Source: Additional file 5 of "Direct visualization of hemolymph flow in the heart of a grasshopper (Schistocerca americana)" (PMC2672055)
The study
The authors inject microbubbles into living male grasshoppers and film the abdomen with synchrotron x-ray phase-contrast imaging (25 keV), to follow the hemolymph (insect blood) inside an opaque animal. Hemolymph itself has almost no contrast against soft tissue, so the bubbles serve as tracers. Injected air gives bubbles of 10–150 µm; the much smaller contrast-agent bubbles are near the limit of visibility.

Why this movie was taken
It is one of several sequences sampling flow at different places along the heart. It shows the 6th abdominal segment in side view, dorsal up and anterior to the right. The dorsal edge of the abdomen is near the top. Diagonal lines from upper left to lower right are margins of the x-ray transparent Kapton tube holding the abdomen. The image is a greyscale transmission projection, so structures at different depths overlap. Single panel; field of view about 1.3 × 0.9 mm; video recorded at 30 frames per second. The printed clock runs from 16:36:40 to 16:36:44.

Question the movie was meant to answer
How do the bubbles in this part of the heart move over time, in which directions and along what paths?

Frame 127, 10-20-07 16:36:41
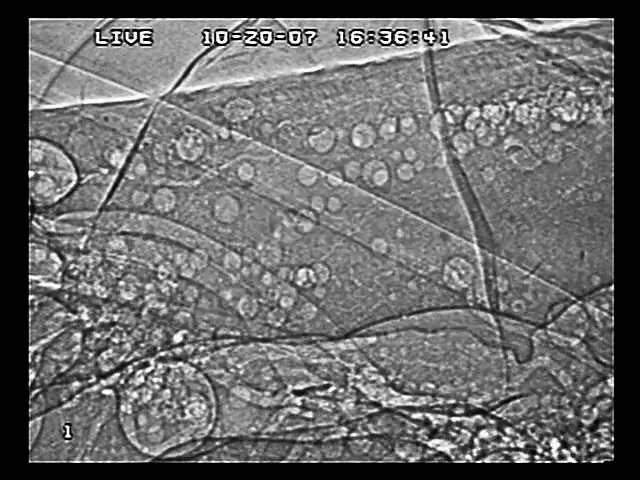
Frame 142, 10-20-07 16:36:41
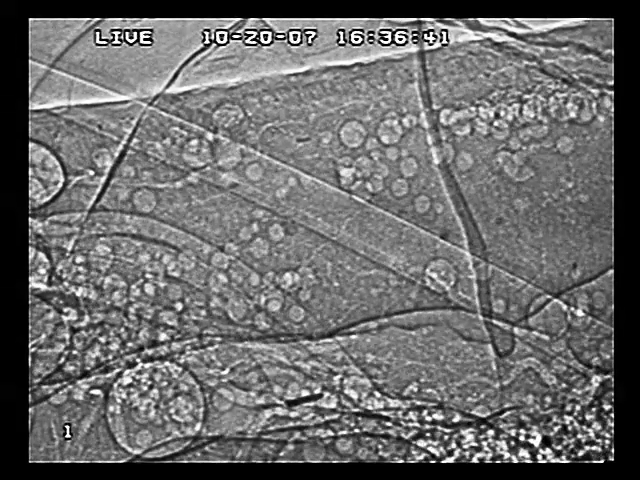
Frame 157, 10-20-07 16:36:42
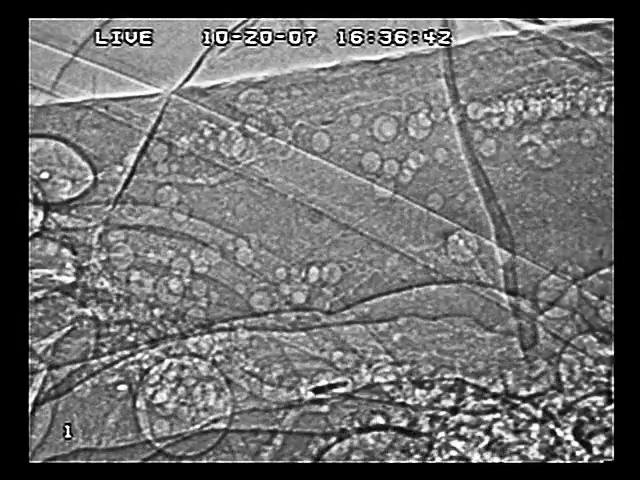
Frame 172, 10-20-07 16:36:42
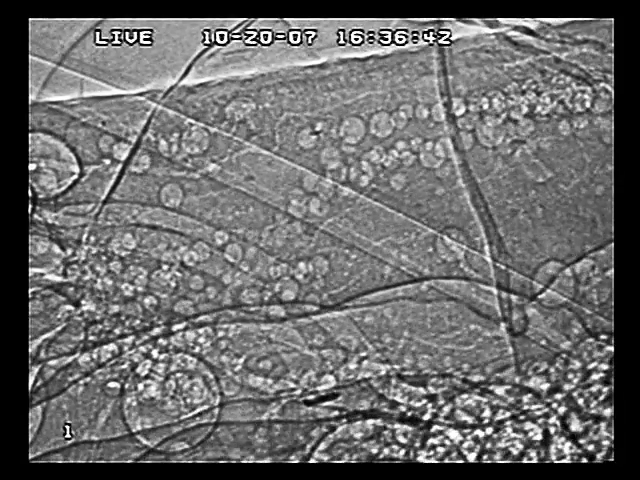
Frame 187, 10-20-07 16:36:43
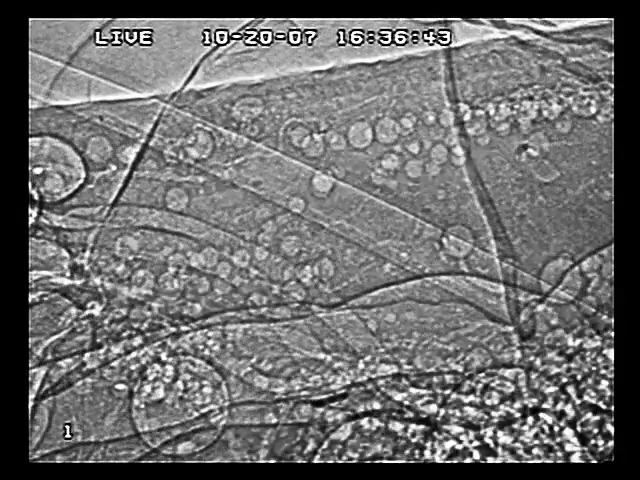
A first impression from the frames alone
Large bubbles hover deep in the body instead of floating up, so many are probably confined or held. Seen: bubbles of about 30-50 µm stay beneath the arched strands for much of the movie. A roughly 50 µm mid-segment bubble jumps 45-50 µm dorsally, holds, then dips ventrally. Established physics: Stokes' law gives a free 50 µm air bubble in water a rise of about 1.4 mm/s, or several millimetres over this clip. Even several-fold higher viscosity would leave an obvious rise. Inference, if dorsal is also up against gravity: the deep bubbles are pinned, stuck to tissue, or roofed by membranes, and the sudden jumps are releases or movements of the compartment. Conversely, the straight dorsal row may be bubbles pressed against the roof of a vessel or sinus. They would then trace slow near-wall flow and mark a wall that is otherwise unseen.

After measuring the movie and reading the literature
Deep air bubbles are held, not floating up
Seven of eight deep air bubbles followed in one grasshopper film moved with the surrounding tissue instead of floating up, so something probably holds or roofs them, which fits what the source paper already says about buoyant and static bubbles.

The decisive tests of why these bubbles stay down, inverting the animal, using neutrally buoyant tracers, or imaging a roof in depth, cannot be run on the published movies. What can be tested is whether they rise.

The film is real-time for frames 92-210 and is then replayed slowly, so it holds about 3.5 s of biology. The abdomen shifts and deforms by tens of micrometres, so bubbles were measured against tissue. Eight deep bubbles were picked by hand. Seven of eight, about 20-52 um across, ended within -14 to +4 um of their tissue position after 2.8 s; Stokes' law in water predicts about 0.7-4 mm. The eighth, the largest, rose about 46 um on a noisy track. Single landmarks give conflicting drifts of -41 to +26 um, still tiny beside the prediction.

Two mid-segment bubbles did jump and hold. One rose about 50 um; the other about 55 um, of which only 24 um is securely matched. Neither was in place beforehand, so a release of a pinned bubble is unlikely. The reported dip is within error.

Elsewhere, one of two deep bubbles in file 2 could be tracked, and it kept its tissue position for 17 s with a net change of 2.5 um. In file 6 three of four barely changed height in 1.8 s and one rose 31 um, without tissue correction. File 7 could not show that the same bubbles persist.

The reader's main doubt, gravity, is settled by the paper: abdomen parallel to the ground, beam across it. The paper also holds most of the inference. Buoyant bubbles collect under the dorsal diaphragm and mark the dorsal edge of the heart; pericardial bubbles may be static, and this movie shows a bend in the heart tube. It also shows a bubble outside the heart moving dorsally, so being held is not general. A later paper on this species reports particles stuck to tissues.

The best account is ordinary: most of the deep bubbles counted here are roofed or stuck, while bubbles in the heart probably float to its wall between strokes. Seen: movement with the tissue, and rise then stop. Untested: what holds the deep ones, and what stops the others. The two risers were also carried by flow, so they show that the tracker detects vertical motion, not that buoyancy drove it. Left beyond the paper are numbers for one clip and a weakly supported idea that stopping heights map hidden walls. Interest is low.

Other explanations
1. Adhesion or trapping rather than a roof: about 35-40%, a sub-case of 'held'. For: bubbles touch one another and some lie along strands; particles sticking to tissues are reported in this species. Not tested here.
2. Gravity not along the image vertical: <3%. Methods and Discussion: abdomen horizontal, beam across it.
3. Not gas (fat droplets, cells): about 5% for individual profiles. The deep profiles look like the mobile bubbles and the authors call them bubbles; not independently tested.
4. Viscous fluid alone: about 5%. Drift below 25 um needs a viscosity about 25-150 times water. Nearby bubbles rose at roughly 0.25 mm/s (A) and up to 0.5-0.7 mm/s (X, partly a weak match), but inflow may contribute, so this is not a clean buoyancy control.
5. Downward flow balancing buoyancy: <3%; it would have to match every bubble size and the tissue motion.
6. Reader's 'jumps are releases of pinned bubbles': about 10%. A and X were not visible at those places just before arriving. 'Movement of the compartment' is not excluded for part of the rise.
7. Tracking, codec or tissue-motion artefact: <5% for the seven deep bubbles (about 90 frames each, visible by eye); about 15% for the size of X's jump, where codec ghosting is visible.

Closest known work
PMC2672055 (opened, source): nearest. Same bubbles; roofing by diaphragm and heart wall and static pericardial bubbles are stated. Left as new: only the numbers for 7 of 8 bubbles in one clip and the comparison with Stokes rise.
PMC10036482 (opened): same species, neutrally buoyant particles; states that particles and hemocytes get stuck on tissues in body and wings. Differs in tracer, optics and site.
PMC3510235 (not opened, search summary only): pathogens sequestered by hemocytes on the mosquito heart; a lead for trapping, not a test.
PMC4351547 (not opened, search summary only): CO2 microbubbles as x-ray flow tracers in rat blood; a method parallel.

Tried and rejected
Slow-motion replay as a second event: rejected, same clock. Whole-region correlation as tissue reference: lost lock in several zones. Single-landmark drift: gives opposite signs for dorsal and ventral landmarks, replaced by a three-landmark fit; that fit is exact for three points, so it carries no error estimate of its own. Long tracks of A, D, E and G slid onto other features and were not used. Bubble B, a mid-segment bubble at the left, ends at -25 um after correction, also no rise but not counted as deep. Same-bubble persistence from S5 to S7: inconclusive. Failed tracks: S2 right bubble and tracheal crossing, S6 tissue ring and upper free bubble. Automatic diameters failed for H in three of five frames and scattered for d3, d5 and d8.

